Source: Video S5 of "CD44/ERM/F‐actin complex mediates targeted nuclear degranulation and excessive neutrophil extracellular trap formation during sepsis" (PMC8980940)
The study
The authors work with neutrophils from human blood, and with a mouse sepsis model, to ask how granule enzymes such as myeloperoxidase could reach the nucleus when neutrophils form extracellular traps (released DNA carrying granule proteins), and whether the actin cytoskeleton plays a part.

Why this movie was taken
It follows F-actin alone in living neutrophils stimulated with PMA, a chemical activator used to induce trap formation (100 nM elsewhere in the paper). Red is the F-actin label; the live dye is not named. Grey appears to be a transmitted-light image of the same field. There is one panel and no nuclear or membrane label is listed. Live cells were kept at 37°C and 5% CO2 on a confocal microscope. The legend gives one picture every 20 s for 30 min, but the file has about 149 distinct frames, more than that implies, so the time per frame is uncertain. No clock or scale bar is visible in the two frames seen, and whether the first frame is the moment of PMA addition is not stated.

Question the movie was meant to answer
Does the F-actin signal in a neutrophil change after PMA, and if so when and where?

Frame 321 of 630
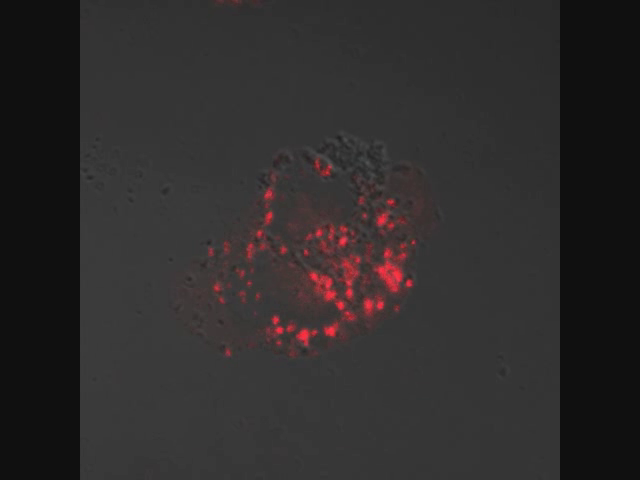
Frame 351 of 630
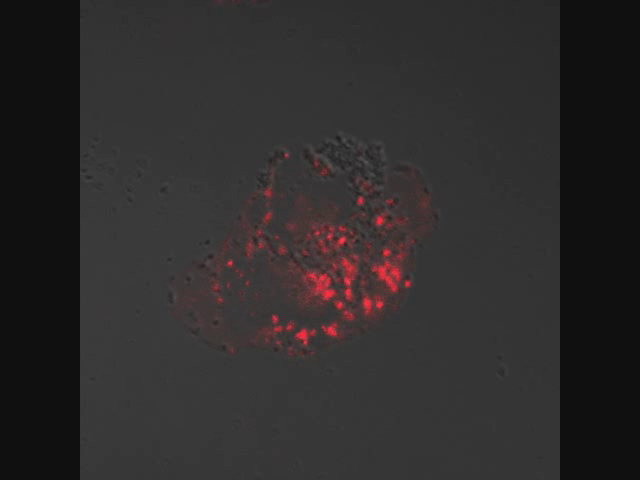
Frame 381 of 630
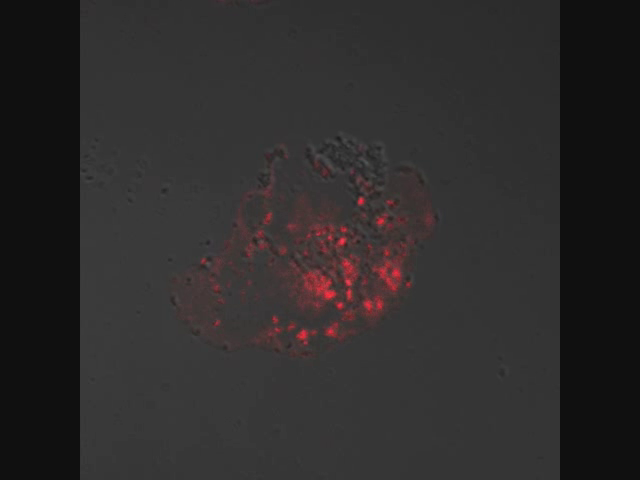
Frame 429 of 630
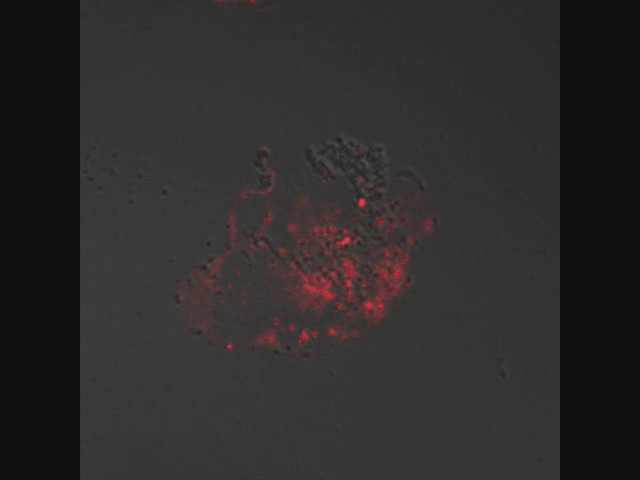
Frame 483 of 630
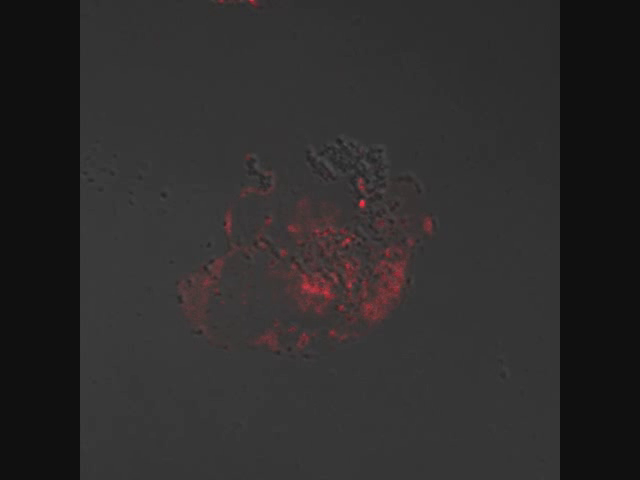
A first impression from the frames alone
A slow second expansion of label-free space, long after the fast outflow has ended. Frames: cytoplasmic outflow nearly stops by about frame 303. Later the wall over the upper lobe opens and its knob draws away (321-483), a clear pocket opens at the upper lobe's left shoulder (351 onward), and the bead line left of the lower lobe disappears as a smooth clear area extends to the apron (351-625). Inference: these late changes next to the two lobes could come from a swelling, granule-excluding and actin-excluding gel such as decondensing chromatin. Membrane recoil or drainage could do the same. The notes treat these openings mainly one by one; a common internal push would tie them together.

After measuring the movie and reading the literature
Clear space widens slowly in a burst neutrophil
In one activated neutrophil that has broken open, clear spaces keep widening on one side and stained cytoplasm is packed into rims; swelling DNA is a likely cause, but DNA was not stained in this cell.

The deciding test cannot be run: this movie has no DNA or nuclear-envelope label and no inhibitor. What is seen is movement of clear space and stained material in one cell; the cause is inferred.

The neutrophil breaks open between frames 253 and 261. The cell body then stays in place. At the left shoulder a smooth pocket widens from about 22 to 42 px between frames 339 and 625; its outer rim moves out and slows while the inner wall stays fixed. In the left apron, from 411 to 625, the inner edge of red moves 30 px outward. Red area falls 65% and mean red rises from 14.5 to 34, while summed red falls only 16%, against 42% for the whole cell. Stained material is being concentrated, not only bleached.

Other parts fail. The upper wall starts opening early and its free end curls back, as torn cortex would. The bead line fades in place. The left outer margin moves inward and the bottom and right do not move out. So 2 of 3 places show outward spread, one-sided and staggered; a common push in a separate second phase is not supported.

Could the clear material be DNA? Sister cells make it plausible. In 2 of 3 S3 cells label-poor space grows over fourfold and its DNA share reaches 0.81 and 0.89; the third reaches 0.47, and S1 reaches 0.63. While the actin wall lasts, DNA front and wall move together on 5 of 6 lines from two cells (detrended r 0.72-0.84), but frame-to-frame agreement is weak and shared cell movement may contribute. Several results go against it: S2 label-poor space is mostly DNA-negative, the unstimulated S6 cell also gains DNA and label-poor area, and S5's pocket lies outside a fixed wall, as a bleb or vacuole would. The apron could be contracting, since its red moves more upward than leftward.

The paper uses this movie only for actin repolymerisation; none of the six main figures plots the event. Neubert 2018 (PMC6138659) already established chromatin swelling as the rupturing force, linked one-sided rupture to nuclear position, and saw F-actin left at the margin. What remains is modest: one already opened cell in which clear spaces widen in sequence and pack stained remains together. A DNA dye in the same preparation would decide it: DNA in the shoulder pocket and behind the apron front supports swelling; DNA confined to the old lobes refutes it.

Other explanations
A. Recoil and curling of torn cortex. For: arc lost by 339, free end curls and stops. Against: no round pocket or apron concentration expected. 0.6 as main cause of the wall gap; 0.1 elsewhere.

B. Fluid-filled bleb, vacuole or widened envelope. For: smooth round pocket outside a fixed wall; S2 and unstimulated S6 have round DNA-free spaces. Against: poor fit to the apron. 0.35 for the shoulder.

C. Contraction or drainage of the apron. For: outer granule moves in while the inner edge moves out; the red centroid moves more up (15 px) than left (5 px), which is not simply away from the lower lobe. Against: no motor or force data. 0.4 for the apron.

D. Fading or loss of label. For: whole-cell red falls 42% over 411-625; beads fade in place. Against: apron mean rises 2.3-fold. 0.7 for the bead line only.

E. Drift, focus, splice. Body fixed within a few px; small grey-level step near 501. Out-of-plane movement cannot be excluded in a single plane.

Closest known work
PMC6138659 (opened), Neubert 2018: nearest. Chromatin swelling in PMA-treated human neutrophils fills the cell and ruptures the membrane; rupture site is related to uneven position of the nucleus in the cell; remaining F-actin accumulates at the cell margin before decondensation. Same: swelling as the force, one-sidedness, actin at the margin. Differs: those passages concern events up to rupture and image DNA; here the cell is already open and DNA is not labelled.

PMC10418979 (opened): staged nuclear swelling and release through a membrane pore, fixed time points. Differs: passages read have no tracking after rupture.

PMC7132277 (Thiam 2020): tried, not available. PMC7502743: seen in search only.

Left as new: in one cell, shoulder and apron clear spaces widen one after another after opening, with apron red concentrated.

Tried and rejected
Texture-plus-red threshold merges clear interior with background once the wall opens, so no total clear area is given. S4 blue brightness jumps and merges cells, so S4 is not used for rates. First S3 correlation gave 0.99, 0.98, 0.35, -0.03, -0.53, -0.55; the low and negative values arose at least partly because 'outermost red' jumps inward after the wall is lost. Rerun while the wall persists, detrended: 0.79, 0.72, 0.77, 0.84, 0.35, 0.79. This cut-off was chosen after seeing the first result. An earlier statement that S1 lacks outward push was not measured and is withdrawn; S1's box also includes part of a neighbouring cell. Debris-patch drift estimates failed. Automatic shoulder-rim values before about 339 jump between features and are not used.

